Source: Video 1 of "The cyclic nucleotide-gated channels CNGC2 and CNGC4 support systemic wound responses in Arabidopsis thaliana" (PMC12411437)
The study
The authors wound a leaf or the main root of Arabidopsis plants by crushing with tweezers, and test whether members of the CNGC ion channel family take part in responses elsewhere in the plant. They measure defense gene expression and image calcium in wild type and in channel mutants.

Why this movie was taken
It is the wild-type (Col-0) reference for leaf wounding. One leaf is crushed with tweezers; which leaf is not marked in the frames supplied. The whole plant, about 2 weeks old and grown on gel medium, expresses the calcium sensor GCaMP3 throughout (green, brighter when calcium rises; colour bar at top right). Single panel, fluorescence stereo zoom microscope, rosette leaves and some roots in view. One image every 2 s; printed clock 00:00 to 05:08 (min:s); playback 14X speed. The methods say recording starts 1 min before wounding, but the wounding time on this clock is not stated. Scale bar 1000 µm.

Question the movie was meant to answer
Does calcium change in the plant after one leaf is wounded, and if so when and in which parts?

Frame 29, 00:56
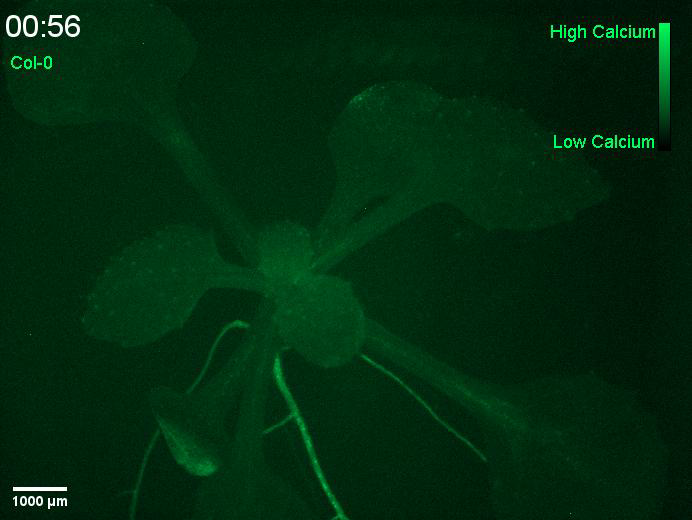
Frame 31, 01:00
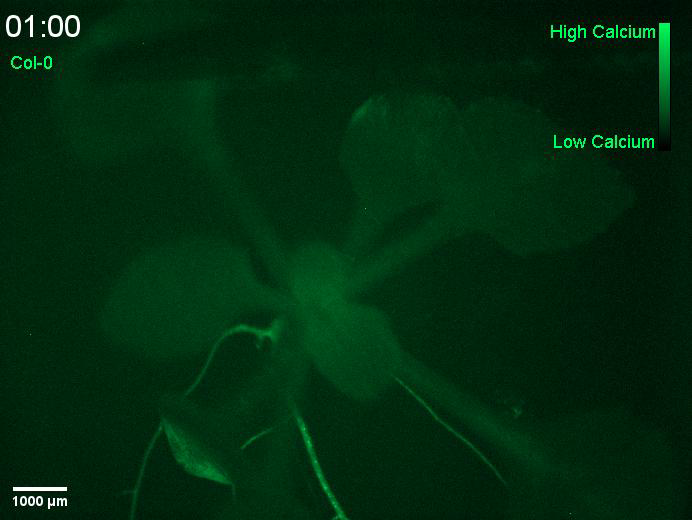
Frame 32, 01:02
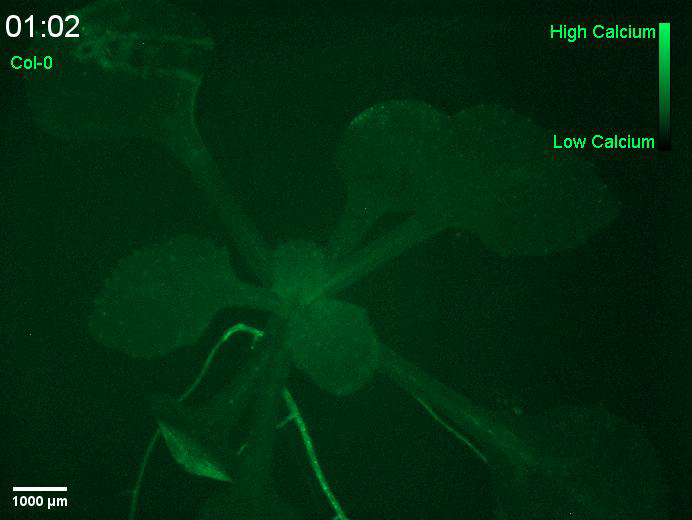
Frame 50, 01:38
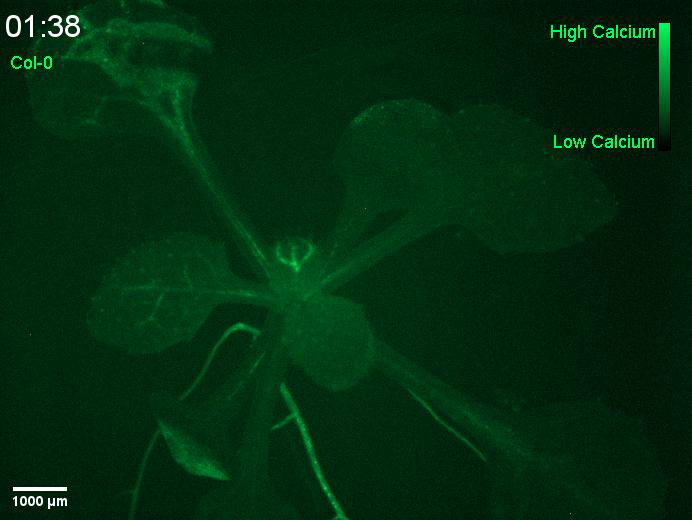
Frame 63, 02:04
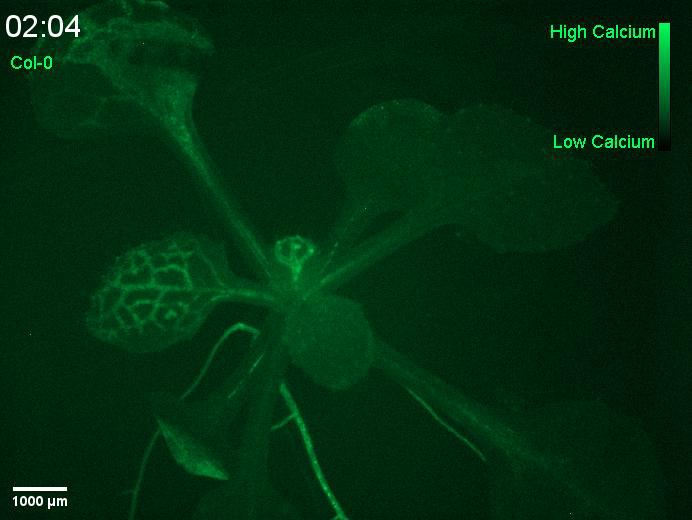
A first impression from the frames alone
The signal pauses at the stem, and the nearest young leaf fires after the left leaf's petiole. Seen: the stem end of the wounded petiole rises at 01:12-01:14, the left petiole at 01:20-01:22, and the small young leaf only from 01:30, although it sits almost against the wounded petiole's base. At the petiole's speed of roughly 0.4 mm/s, a direct path of about a millimetre would take a few seconds. Inference: the strand joining wounded and young leaf may run a long way through the stem, flow may slow or be diluted at the node, or young cells may need to build to a threshold. Arrival order may therefore report vascular wiring and not distance.

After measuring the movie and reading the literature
Calcium signal reaches petiole before nearby young leaf
In one wild-type plant, after one leaf was crushed, calcium rose at the base of its stalk, about 8 seconds later in a neighbouring leaf's stalk and about 4 seconds after that in the smallest responding leaf, but the junction between them is hidden, so the cause of the delay cannot be seen.

The cause of the delay cannot be tested here: the junction is covered, leaves are not numbered and strands are invisible. What can be tested is timing.

When one leaf of this wild-type plant is crushed, calcium rises at the base of its stalk at 01:12, in the left leaf's stalk at 01:20 and in the small young leaf at 01:24. Drift is at most half a pixel and the other small central leaf stays flat, so the order is real in this plant. The first reader's 01:30 for the young leaf is late: the rise begins as a slow foot doubling every 3 s, and the exact start depends on the cut.

Two parts of the claim fail. No pause at the stem is seen, because nothing usable is visible there. No 0.4 mm/s front can be measured, because 3 mm of the wounded stalk brightens almost together. The comparison is also uneven, a bare stalk against the blade of a leaf with a hidden base. Blade against blade, the young leaf is earlier than the left leaf.

Across movies, the stalk-first order is clear in 1 of 2 testable leaf-wound plants: in cngc19-1 the two start within 4 s of each other and the young leaf reaches half-rise first. A lag of 10-14 s between wounded base and young leaf appears in 3 of 4 plants with a responding young leaf, but in cngc2-1 it is only 2-4 s; in cngc4-1 the small leaf stays silent. After root wounding, stalks lead the young blade by 2 s, and young and older blades start within a few seconds, which gives little support to slow young cells. Three of these four leaf-wound comparison lags come from channel mutants, one from wild type... that is, wild type is counted once.

The lag exceeds what half a millimetre needs at published speeds of 0.1-0.5 mm/s, so hidden path, dilution or response time contributes. Since 12 s fits any path from 1.2 to 6 mm, the movie cannot choose.

The paper shows both leaves responding in this plant and invokes n+4/n+5 connections; its other wounding figures pool leaves and give no order. That connection outweighs closeness is already in print. I judge this an ordinary arrival sequence through a hidden junction, and a modest new case of a known kind.

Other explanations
Rivals overlap, so probabilities need not sum to one.
(1) Vascular wiring, a long strand through the stem (about 40% as a contributor). For: lag too long for a straight line in 3 of 4 plants; responding leaves lie on one side (Fig. 3A). Against: leaves unnumbered, strands invisible, cngc2-1 lag only 2-4 s. 12 s at 0.1-0.5 mm/s allows 1.2-6 mm, so any path fits. Needed test, dye or sectioning, cannot be run.
(2) Dilution or slow flow at the node and threshold arrival (about 30%). For: gradual foot, published threshold models. Against: a foot also results from blurred light from deeper tissue or cooperative sensor binding; nothing measured in the node.
(3) Young cells need longer (about 10%). Against: after root wounding young blade starts at 38 and older blades at 37-38 and 40-41; paper's Fig. 5D,G show similar Col-0 starts. Slightly for: in that movie petioles lead the young blade by 2 s, and its half-rise (43) is later than petioles (38-39).
(4) Drift, focus or threshold artefact as the whole order (under 5%). Against: drift 0.5 px or less, unresponsive neighbouring leaf flat, order kept at four pixel cuts and four grey cuts. For: baseline after movement is only 4 frames, and the size of the lag does depend on the cut.

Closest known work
Nearest: PMC9586480 (opened): vascular calcium waves at about 100-500 um/s, consistent with bulk flow. Same kind of wave and speed; passages read do not time the rosette node or compare two systemic leaves.
PMC11850895 (opened): leaf n connects with n±5 and n±8 while n±3 may be close but unconnected; each systemic leaf scored for transmission. Same idea that connection, not proximity, decides; no node delay in passages read.
PMC4399992 (opened): systemic induction follows orthostichy, slower readouts.
PMC6872641 (opened): arrival as a threshold of a xylem-carried substance; theory in a straight tube.
PMC12054841 (opened): hydromechanical model of elicitor transport to distant leaves; no node timing in passages read.
PMC12411437: source, opened.
Toyota 2018 and Nguyen 2018 are cited by the source but were not found or opened, and could contain this timing.
What is left as new: only the per-part timing around one wild-type node, with a similar base-to-young-leaf lag in two mutant plants.

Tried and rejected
Raw phase correlation for drift, locked on fixed-pattern noise. Kymograph through the node, no usable signal. Wave speed along the wounded petiole, no ordered onset. Half-rise alone as arrival time in petioles, misleading because they keep rising in a second slow phase. My earlier lags of 12-18 s (cngc19-1) and 14-20 s (cngc20) from a check used mixed cuts; one common test gives 10-14 s and about 12 s. The cngc20 'young up' value of 39 at the strictest pixel cut is ignored as an outlier against 47 at the other three. Root and movement-affected petiole ROIs, and the silent cngc4-1 small leaf, were not used for fine timing.

